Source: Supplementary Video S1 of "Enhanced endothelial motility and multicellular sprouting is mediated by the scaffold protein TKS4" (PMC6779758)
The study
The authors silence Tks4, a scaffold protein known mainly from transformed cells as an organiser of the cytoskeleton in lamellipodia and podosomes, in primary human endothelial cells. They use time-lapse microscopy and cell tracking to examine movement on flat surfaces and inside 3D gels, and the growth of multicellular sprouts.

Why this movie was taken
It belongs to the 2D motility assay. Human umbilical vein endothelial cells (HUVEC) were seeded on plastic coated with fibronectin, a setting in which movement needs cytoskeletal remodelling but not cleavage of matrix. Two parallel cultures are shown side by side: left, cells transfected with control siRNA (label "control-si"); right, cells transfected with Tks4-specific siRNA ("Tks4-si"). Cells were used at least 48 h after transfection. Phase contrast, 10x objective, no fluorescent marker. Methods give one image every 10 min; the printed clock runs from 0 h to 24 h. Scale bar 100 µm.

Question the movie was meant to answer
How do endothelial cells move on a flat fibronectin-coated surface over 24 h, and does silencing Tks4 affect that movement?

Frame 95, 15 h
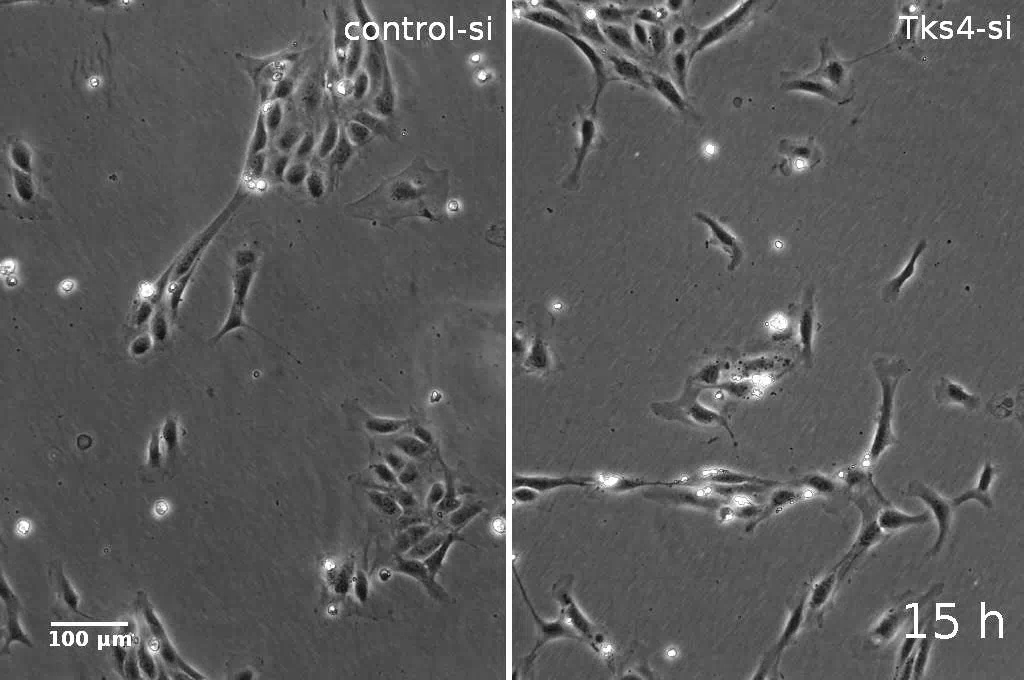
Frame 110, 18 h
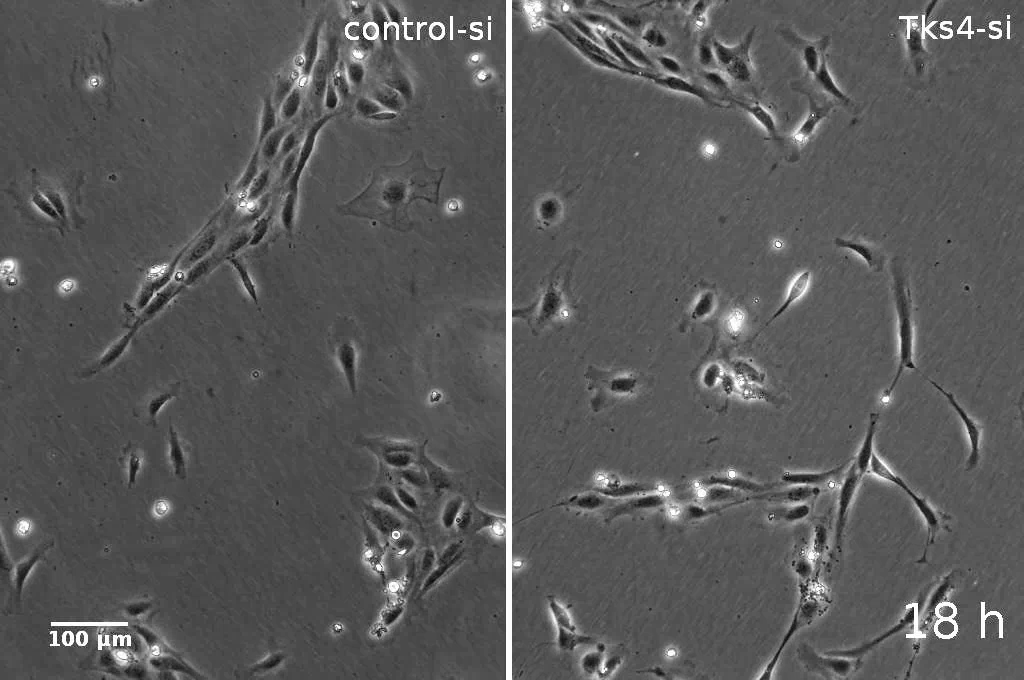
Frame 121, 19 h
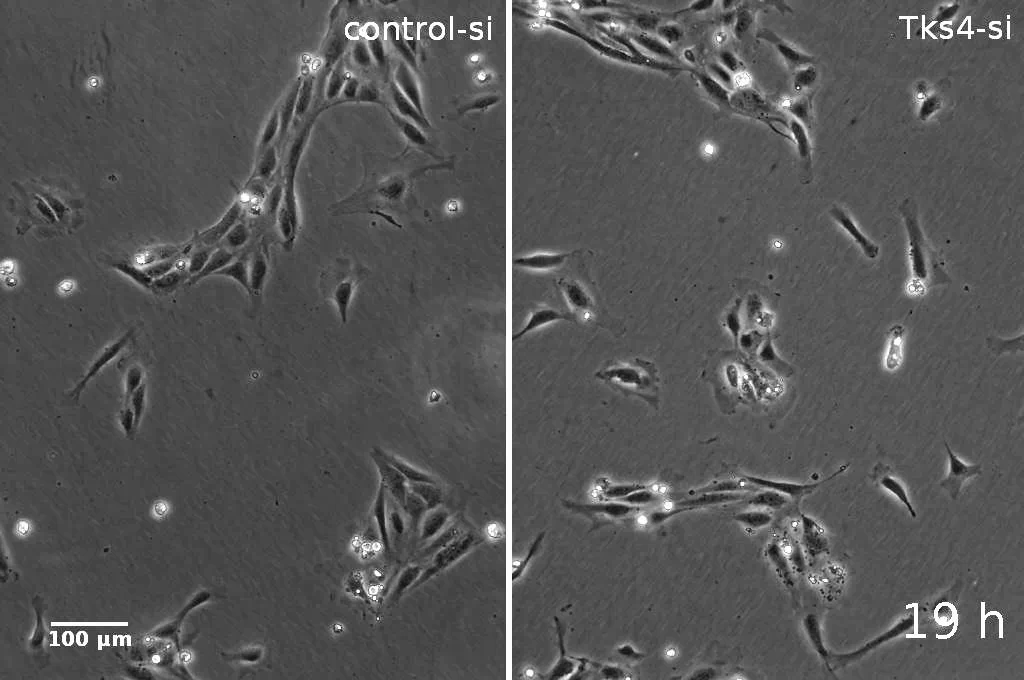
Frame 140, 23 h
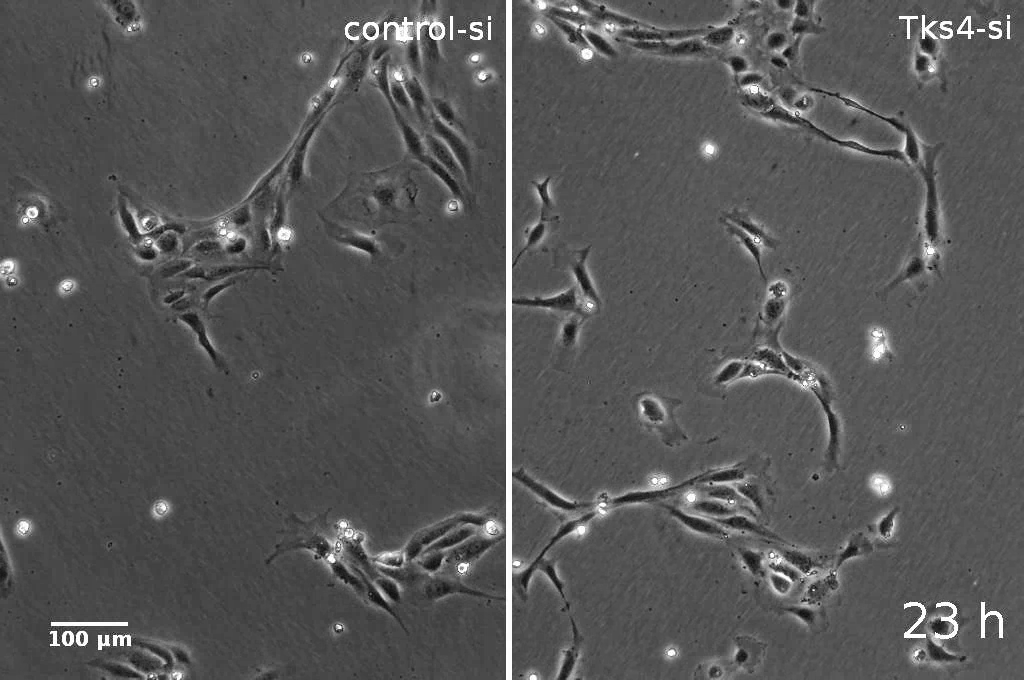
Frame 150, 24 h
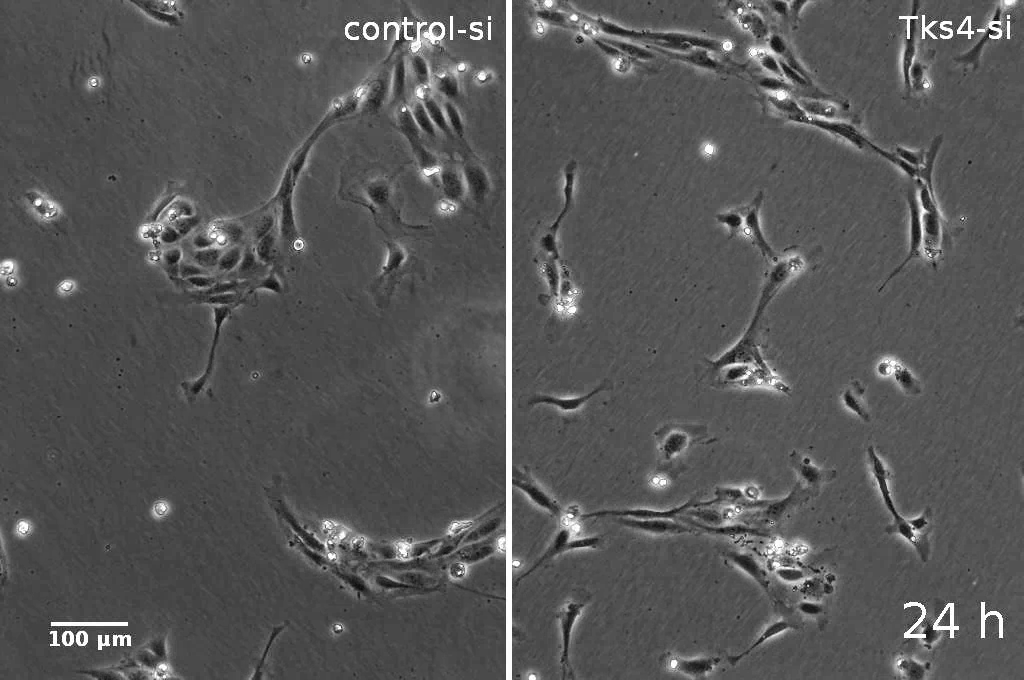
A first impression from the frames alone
Two linked cells turn bright together when a loaded link fails. Seen: in one 10-min step the stretched link disappears. The cell carrying it becomes a compact, very bright body almost in place, and the nearest cell of the pair becomes a bright granular clump. Earlier breaks, such as the silenced arm at about 7 h, produced recoil without brightening. Inference: either one cell's collapse cut the strand, or sudden unloading, membrane tearing or a signal passed through the junction injured both cells. Chance is possible because deaths are common here.

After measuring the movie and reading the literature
One linked cell collapses, its partner seems to recover
In one event, two touching blood-vessel cells turned bright within the same 10 minutes as their chain came apart; one stayed a clump and looks dead, while a living cell spread out of the other bright body nearly two hours later.

Limits first. This is one event. The order of steps within 10 minutes, the death of either cell, the tension and the cause are untested, and Supplementary Figures S4 and S5 were read only as captions.

Endothelial cells on fibronectin pull out into thin chains that form and break all day. The first reader saw two linked cells turn bright when a chain failed and suspected that the break harmed both.

The coincidence is real. Between frames 120 and 121, without drift, splice or exposure change, the roughly 156-um tail of link cell A vanishes, A becomes a compact bright body, and a narrow neighbour, B, becomes a granular clump.

The partnership and outcome differ from the first account. A's old tether ran to C, which stayed spread. B came separately and touched A's debris-bearing tip only about one frame earlier. B's clump stayed on C and shrank to specks, as expected of a dead cell. From frames 131-135 a dark cell with a lamella spread out of A's bright mass and moved about 63 um in 90 min. Rings around A were essentially free of cells until then, and the same measure does detect cells. So 1 of the 2 bright sites gave back a living cell, most likely A. Against this, the cell is smaller than A was (44-155 px against 227 px), the bright phase lasted about 110 min, and two bright bodies stayed behind unidentified.

Of 7 breaks listed by eye, 5 ended without collapse, one of them in the control; one of the five was probably between fresh daughter cells. In the other lethal break, frames 92-93, one cell died while its partner stayed spread, though with a new bright blob. Collapses without an obvious break occur in both arms, including adjacent ones in the control at 109-111. None of 38 brightenings in S2 and S3 was a paired collapse at a break, a weak test because the detector missed B in S1.

The simplest reading is that B died and A detached, rounded and re-spread. Rounding after partial de-adhesion is known in HeLa cells (PMC10165398). The main rival is abnormal division of A: a nearby elongated cell brightened, pinched and divided at 109-112. Injury of both by unloading is less likely but not excluded. Contact-spread death and recovery from apoptosis need reporters.

The passages and figure read report only speed, displacement and area. Nothing ties the event to Tks4. What remains is one coincidence worth faster imaging, and a reminder that a bright collapse need not be a death.

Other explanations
(a) A was dividing abnormally when B died (about 25%). For: a nearby elongated cell brightened at 109-110, pinched at 111 and gave two cells at 112; A had bright flanks at 118-120, shed a necked body at 124, and the re-spread cell is small. Against: knobbly outline, only one spread cell, about 110 min against about 30 min in the checked divisions.
(b) Shared death cause or death spreading by contact; B died, A partly survived (about 12%). For: contact one frame before; neighbouring collapses in control at 109-111. Against: other cells touched debris and stayed spread.
(c) Sudden unloading or membrane tearing injured both (about 7%). Against: 5 of 7 breaks harmless; A's site gave a living cell; the A-B contact was new. Not excluded, since order is unresolved.
(d) Independent coincidence (about 6%). Roughly 7 collapses per panel per 150 frames and about 40 cells (both eye estimates, undercounted) give about 0.001 per named cell and frame, but the event was chosen after looking and a dying cell breaks its own links.
(e) Imaging artefact: not supported.

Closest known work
Nearest opened: PMC10165398, partial de-adhesion triggers actomyosin-driven interphase rounding with re-spreading ability kept. Same: rounding on loss of attachment, then spreading. Differs: HeLa, enzymatic detachment, no dying partner. What is left as new: one unexplained coincidence of a neighbour's collapse with a slow, apparently reversible rounding in endothelial cells. Also opened: PMC6170572, anastasis, recovery after apoptotic shrinkage; needs caspase evidence, absent here. PMC11947162, ferroptosis spreading over membrane contacts; induced, while here one site recovers. Abstract only: PMC3779319, apoptosis-induced apoptosis in Drosophila; PMC3402439, oxidative insult through endothelial gap junctions. One search for death on junction or bridge breakage returned no match.

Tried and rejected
Splice, drift or exposure jump at 120-121: rejected. Old tether as an A-B link: rejected, it ran to C. A cell walking into A's position: none seen. Sudden-brightening detector: also takes mitoses, debris and halos and missed B, so used only for candidates sorted by eye, not for rates between arms. Recent sister cells: A came from the lower strand, B from the upper left; earlier lineage not traced. First S2 crop was misplaced and is not used.

